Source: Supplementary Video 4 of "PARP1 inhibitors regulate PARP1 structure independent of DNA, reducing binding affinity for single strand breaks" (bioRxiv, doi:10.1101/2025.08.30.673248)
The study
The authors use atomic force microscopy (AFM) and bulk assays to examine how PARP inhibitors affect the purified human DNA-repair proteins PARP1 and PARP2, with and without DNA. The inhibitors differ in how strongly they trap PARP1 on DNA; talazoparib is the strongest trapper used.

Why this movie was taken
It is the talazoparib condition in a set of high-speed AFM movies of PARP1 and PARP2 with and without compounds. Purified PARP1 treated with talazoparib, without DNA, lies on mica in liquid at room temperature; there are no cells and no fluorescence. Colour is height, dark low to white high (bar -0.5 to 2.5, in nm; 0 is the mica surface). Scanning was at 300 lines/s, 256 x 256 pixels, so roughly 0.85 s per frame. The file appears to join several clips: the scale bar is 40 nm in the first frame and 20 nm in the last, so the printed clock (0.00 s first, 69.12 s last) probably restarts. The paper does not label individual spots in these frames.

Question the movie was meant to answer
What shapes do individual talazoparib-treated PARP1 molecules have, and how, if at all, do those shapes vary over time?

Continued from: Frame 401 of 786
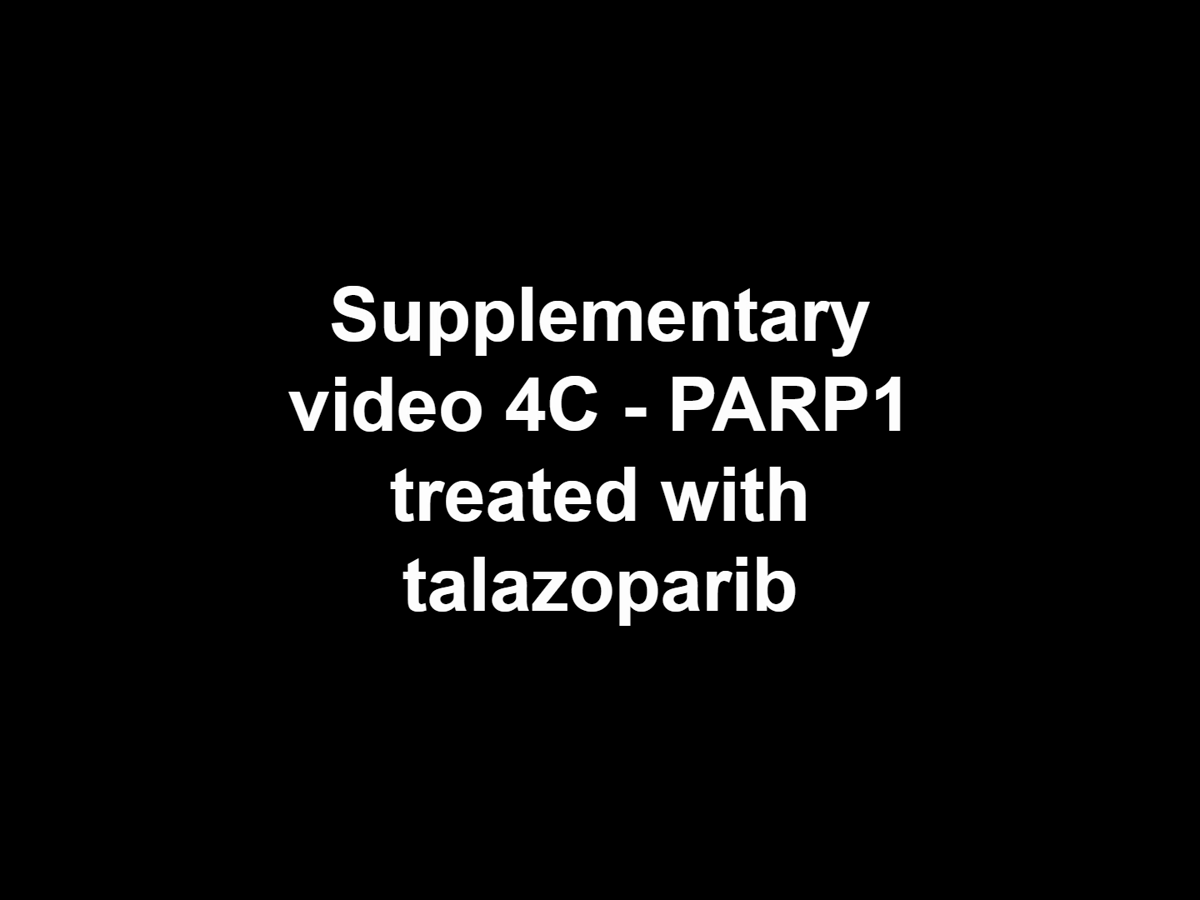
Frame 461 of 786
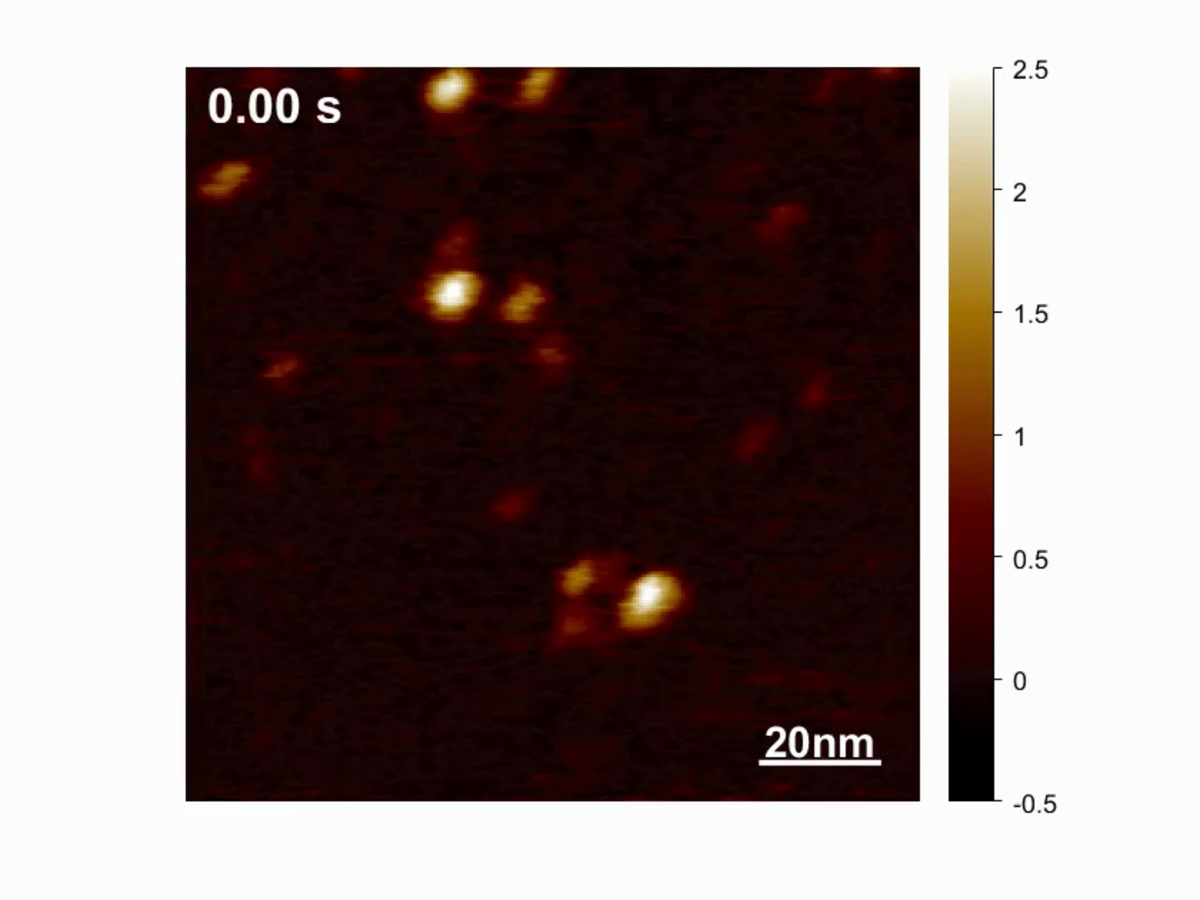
Talazoparib-treated PARP1 starts this third clip mostly as tall cores with lower material beside them, a mixed arrangement between the compact and open forms seen earlier. All three particles about 2.5 nm tall have a neighbour about 1.5 nm high, roughly 11–15 nm away centre to centre, although the uppermost pair is partly cut off by the field's edge. The clearest core also has a second lobe about 0.9 nm high and a faint, partial bridge about 0.5 nm high, so the group forms an incomplete ring about 22 nm across.

Such a repeated pairing in a sparse field suggests that the neighbours are more than chance. They could be one or more domains reaching out on a linker while the rest stay clustered, although a smaller protein or fragment bound nearby would look alike, and similar low particles also lie alone. The shared diagonal elongation of many particles probably reflects tip shape, so it should not be read as conformation. Moving together would support tethering; time zero shows no dynamics.

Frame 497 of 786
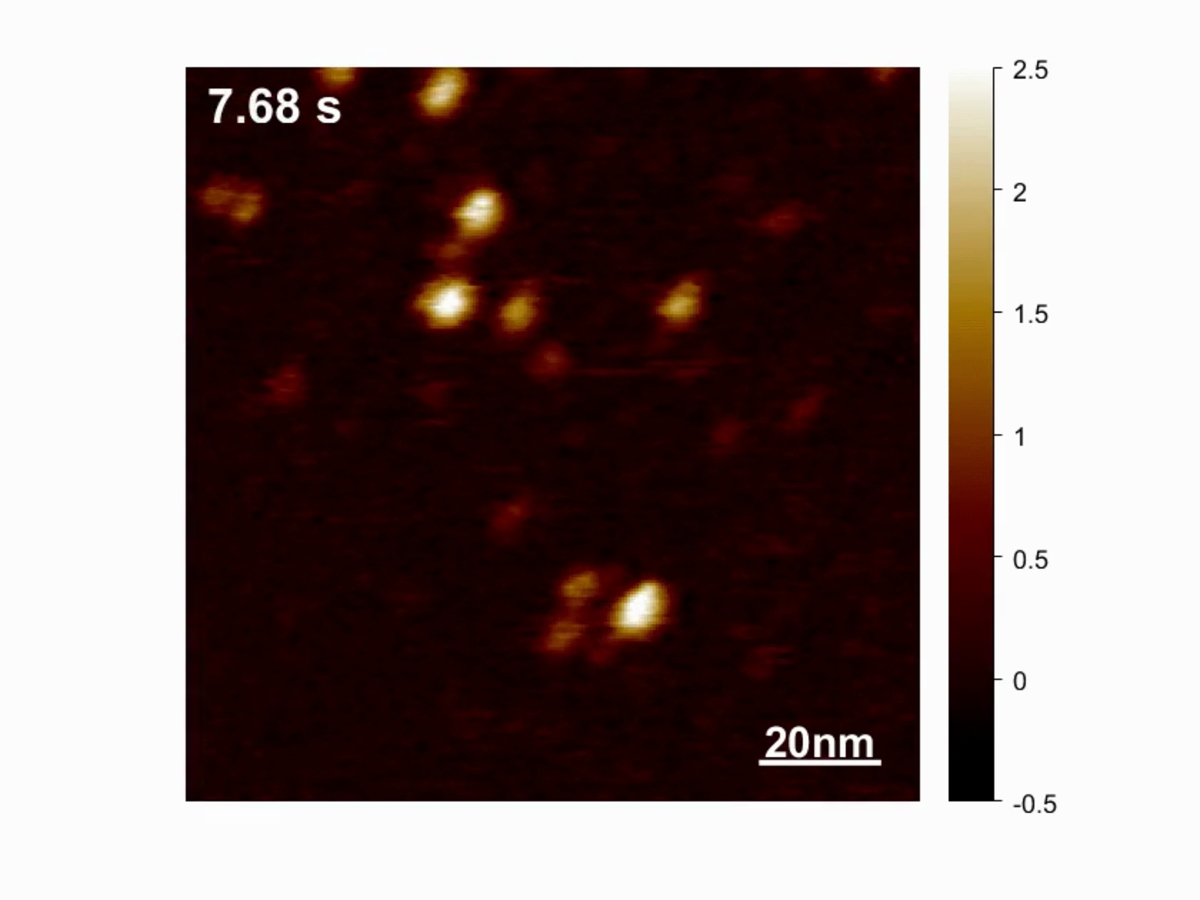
Two of the three drug-treated core-and-neighbour groups keep their arrangement for nearly 8 s, which favours a real association, perhaps through flexible linkers, without proving tethering. The lower core keeps its two main side lobes about 11–12 nm away while one rises slightly, and the middle core keeps its 1.5 nm neighbour. The uppermost core loses its neighbour by about 2.5 s amid streaks, weakening my reading of that pairing as a single extended molecule.

Fresh protein also settles. Streaks cross the area above the middle core at 3.2 s, and by 4.5 s a particle nearly 2.5 nm tall sits there, about 17 nm from the core, with the faint lobe already present lying between them. The abrupt arrival of so much height suggests capture from solution or sliding protein, perhaps held by that lobe, more than a domain extending. Another, about 1.7 nm tall, lands by 7.0 s where a streaky trace appeared just before.

A low particle at the field's left changes outline between one body and two lobes about 5 nm apart from scan to scan, with little net change in apparent volume. Packed domains loosening and closing would look like this, though tip pressure could also deform it.

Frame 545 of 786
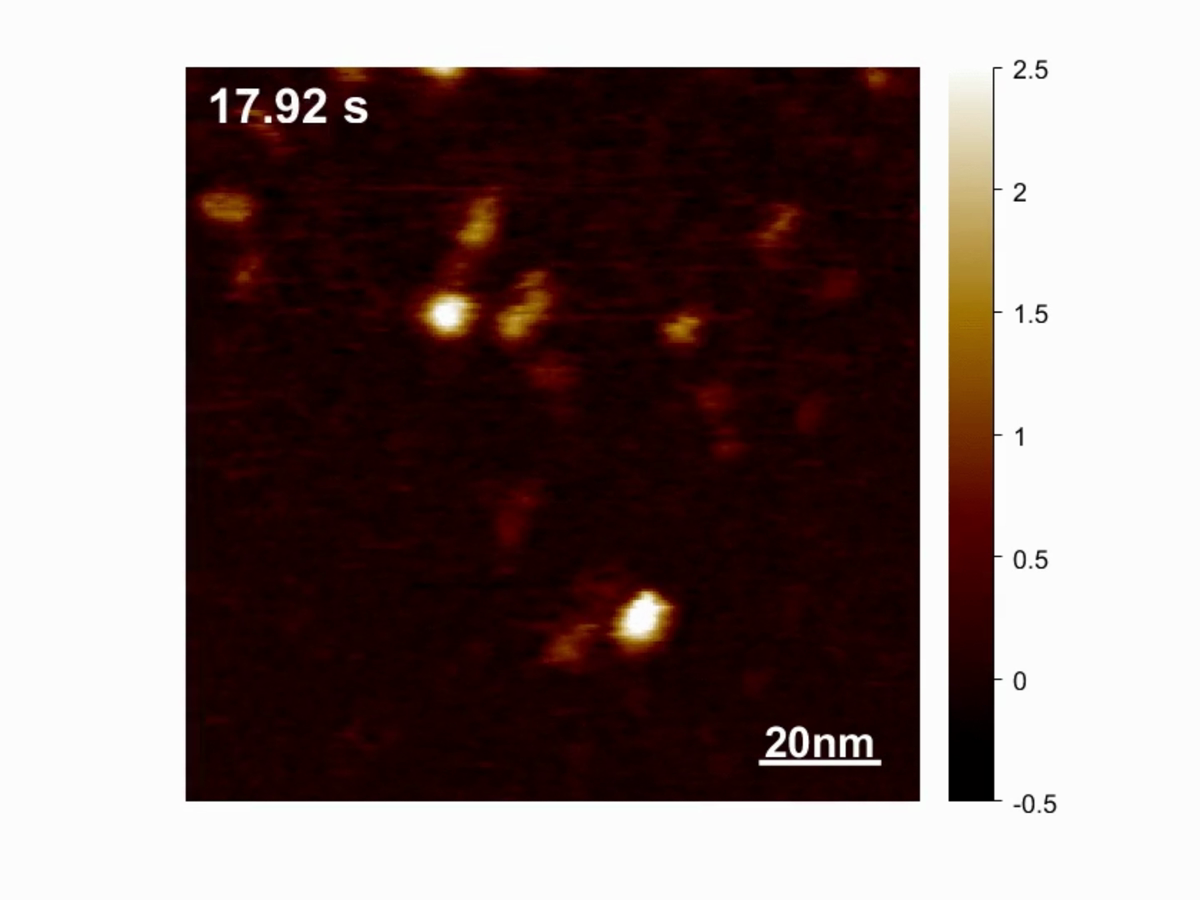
Drug-treated PARP1 now separates into steady tall cores and low pieces that attach, detach and cross between groups. The middle core stays near 2.5 nm high, while its 1.5 nm neighbour lengthens twice. Each time its apparent volume rises from about 50 to 80–90 nm³, so it is taking on protein, not only changing shape. The first time, at 9.6 s, the newly landed right-hand particle has just vanished amid streaks, and the extra volume is gone again by 10.9 s.

The second gain follows a loss elsewhere. A side lobe leaves the lower core at 10.2 s as a line of spots, rests about 16 nm away until 12.2 s, points to the middle group as a short chain at 12.8 s, and is followed by extra material beside the faint outer lobe at 13.4–14.1 s. The neighbour is then enlarged from 14.7 to 17.9 s. The chain is probably one moving piece imaged several times. The lower core is unchanged without this lobe, so the lobe was separable, not a domain tethered to that core.

The protein that landed above the middle core keeps a faint bridge but drops abruptly at about 12.8 s, from about 2.3 to 1.6 nm, losing roughly 40% of its apparent volume. Shedding therefore fits better than spreading. A smaller particle reappears near the vanished right-hand one's site from 16.6 s.

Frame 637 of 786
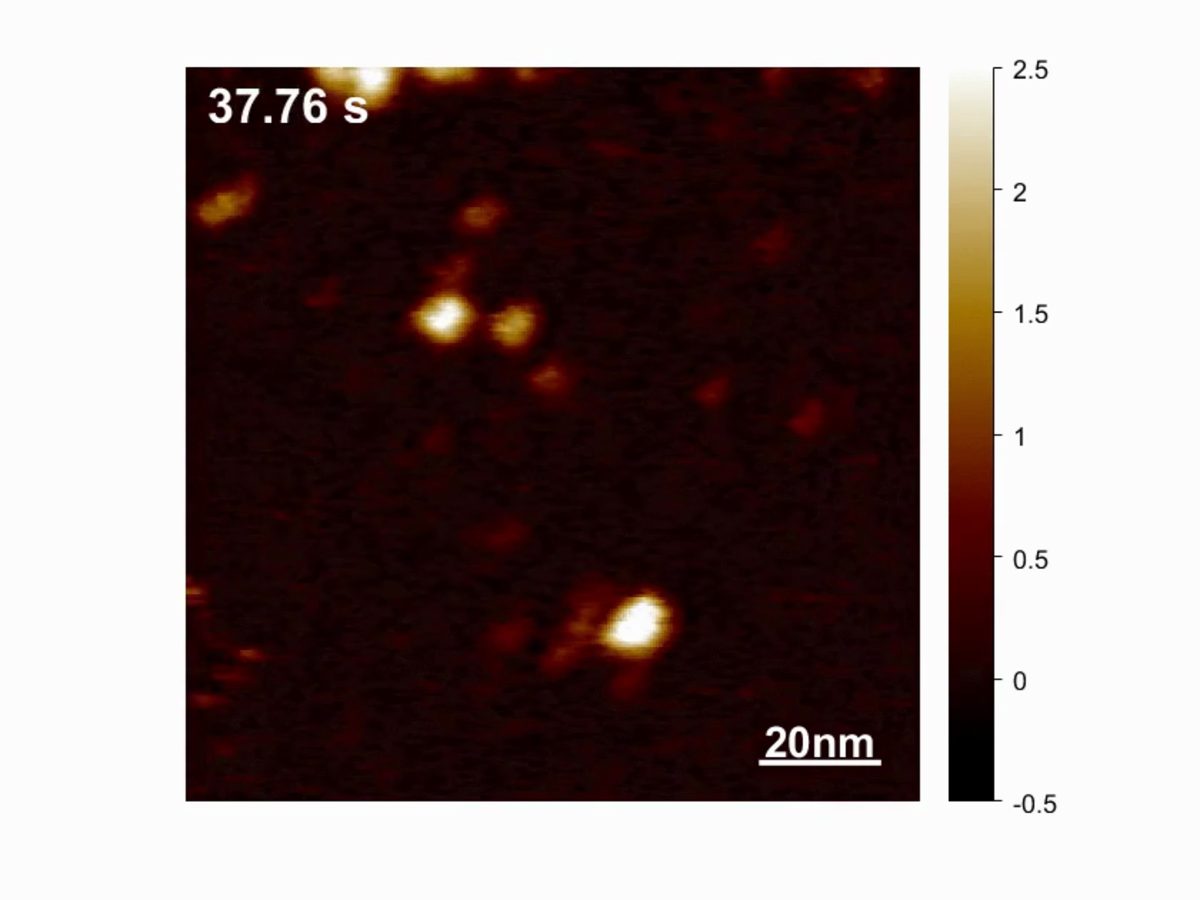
Part of the middle drug-treated PARP1 group settles into a steady beaded arrangement once it gives up captured protein. At 18.6 s the neighbour beside the tall core loses its extension and falls from about 90 to 50 nm³ in apparent volume, so that piece left again and was not simply drawn in. The neighbour then stays compact, about 1.5–1.8 nm high and 11 nm from the core, through 38 s. The faint lobe about 11 nm beyond it also persists.

The protein that landed above the core keeps changing outline, then breaks into streaks at 26.2 s and from 26.9 s is only a remnant about 1 nm high, with most of its apparent volume gone. Most of it therefore detached, while the faint bridge remains. The resulting chain could be one extended PARP1 or several molecules touching.

The lower core keeps its height while the low material beside it keeps changing outline. To the right, one low particle disappears by 21 s and another fades by about 25 s, suggesting weak adsorption. Tall protein builds up at the upper edge near streaks, so fresh molecules or clusters are probably still arriving.

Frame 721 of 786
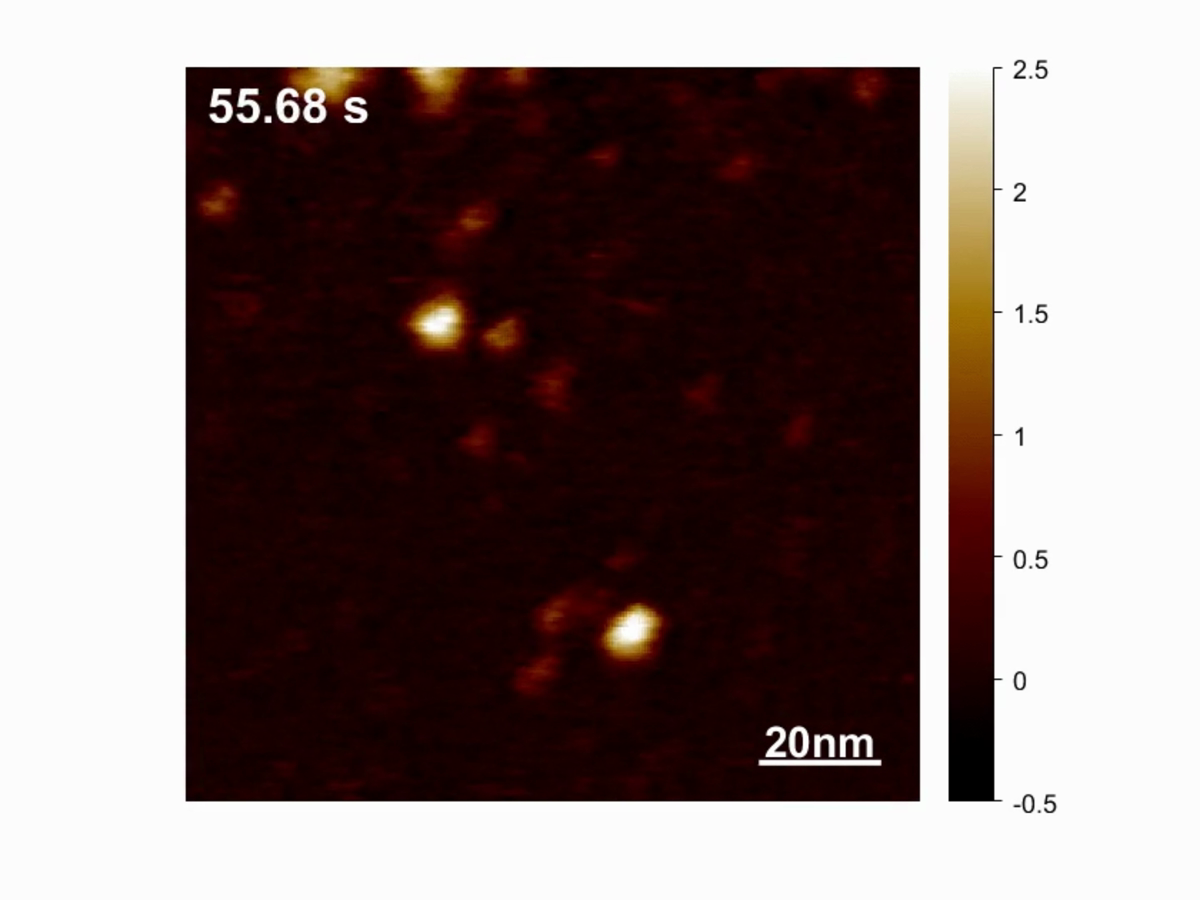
The drug-treated PARP1 stays divided into stable tall cores and flexible or mobile low material. Both cores remain near 2.5 nm, but the middle core's neighbour closes from about 11.5 to 10 nm and touches it at 48–54 s. A gap then reopens, although the centres stay about 10.5 nm apart and the neighbour has become smaller, so its shrinking may account for part of that gap. The approach, with the core unchanged, fits a tethered domain moving on a linker, though two loosely touching molecules could do the same. The upper bridge disappears at about 42 s and does not return, yet its lobe stays in place, so that lobe may be independently adsorbed rather than part of one extended molecule.

Beside the lower core, a diffuse strand about 0.5–0.7 nm high resolves into two lobes by 55.7 s, perhaps as flexible segments collect into beads. A separate low particle, long settled between the groups, seems to shift about 16 nm toward the middle group after 52 s, probably by surface diffusion or a tip push. The neighbour has lost about half its apparent volume at 55.7 s and the left-hand particle is lower too, but whether that lasts is unknown.

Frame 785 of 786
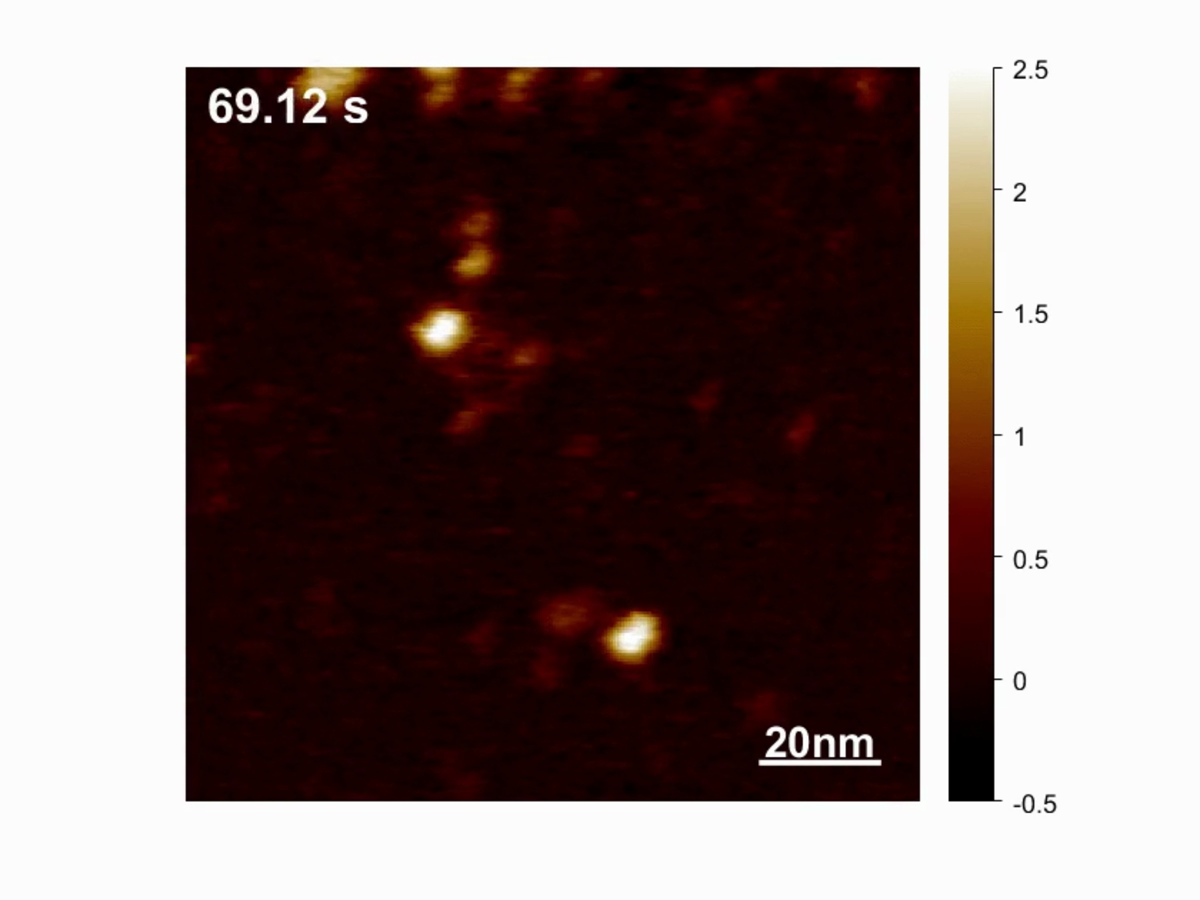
The middle drug-treated PARP1 group rearranges within about two seconds while its core stays near 2.5 nm high. Its neighbour's height recovers to about 1.3–1.6 nm, though it stays somewhat smaller than before. The faint outer lobe then closes in and joins it by 64.6 s. At 65.3 s the neighbour's material reaches up beside the core, at 65.9 s it is fused to the core's upper flank, and from 67.2 s it stands as a lobe above the core. It has turned about 70° around the core, keeps an apparent volume near 40 nm³, and ends about 11 nm away, in contact with the upper lobe; only low, diffuse material remains at the old site. The intermediate positions favour the same object moving around the core. A domain swinging on a linker would explain this, but a loosely bound molecule rolling along the core, or a tip push, could too.

Beside the lower core, the two lobes fade into one broad patch by 69 s, so the beading did not last. The left-hand particle leaves its site by 62 s; nearby streaks suggest weak adsorption.

Across three clips, talazoparib-treated PARP1 combines durable compact cores with changeable low material, much of which comes and goes independently. The drug's contribution still needs the untreated comparison.

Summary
PARP1 is a chain of domains on flexible linkers that behave independently until a DNA break gathers them into an active assembly (PMC4678113). Here talazoparib occupies the catalytic site without DNA, and the most durable forms are compact cores about 2.5 nm tall (the display saturates there) among smaller, mobile protein.

In the first clip (0–75.5 s), one core kept its side lobe throughout. Another lost nearly half its apparent volume by 17 s, held a lobe that had arrived from outside, and merged with it at 48.6–50 s. In the second (0–32.8 s), a four-lobed group became two tall lobes within about 1 s; a third lobe docked at 4.1 s and left by 12.3 s. In the third (0–69.1 s), two tall cores lasted throughout while low pieces attached, detached and crossed between groups. The middle core's neighbour twice gained and lost protein, touched the core at 48–54 s, and moved around it at 65–67 s.

Much of the apparent reshaping is thus exchange of material; linker motion best fits the condensation and the final swing, without being proven.

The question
Partly answered. Talazoparib-treated PARP1 appears mainly as compact single-lobed cores that hold their shape for tens of seconds to over a minute, with a minority of two-lobed or open groups. Frames 301–309 show condensation, 461–785 stable cores with changeable surroundings.

In the same study's untreated recordings, molecules more often look two-lobed or like bent strings of beads that open and close, although some are compact and steady. Most untreated molecules cover about 100–280 nm², against about 75–105 nm² for tall single cores here, and the treated cores tend to be rounder. That agrees with the drug favouring a compact form, but molecules are few, tips and scan scales differ, and it remains uncertain whether each group is one molecule.

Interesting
1. The middle core's low neighbour stayed 9–12 nm away, then turned about 70° around the core at 65–67 s, keeping a volume near 40 nm³ and ending about 11 nm away. A linker may set this reach. Confidence is low to moderate, from one group. Linker-shortened PARP1 should reduce the spacing; a tagged domain could identify the lobe.

2. Four low lobes became two tall ones within about 1 s, each about as large as the nearby compact particle. Two molecules, each folding two lobes into one, would explain this, perhaps a view of compaction itself. Confidence is low to moderate, because only one scan shows the open state. Faster scanning at lower protein concentration, with and without drug, would test it.

3. A particle that landed in the third clip lost apparent volume in two abrupt steps, about 105 to 65 nm³ at 12.8 s and to about 15–20 nm³ by 28 s, as its height fell from about 2.3 to 1.6 to 1 nm. Loss of volume argues for shedding over spreading. Together with pieces of about 30–60 nm³ passing between groups, it suggests fragments or small proteins in the sample. Confidence in the loss is fairly high, in its cause low. Gel or mass photometry of the sample, and varying tip force, would separate these.

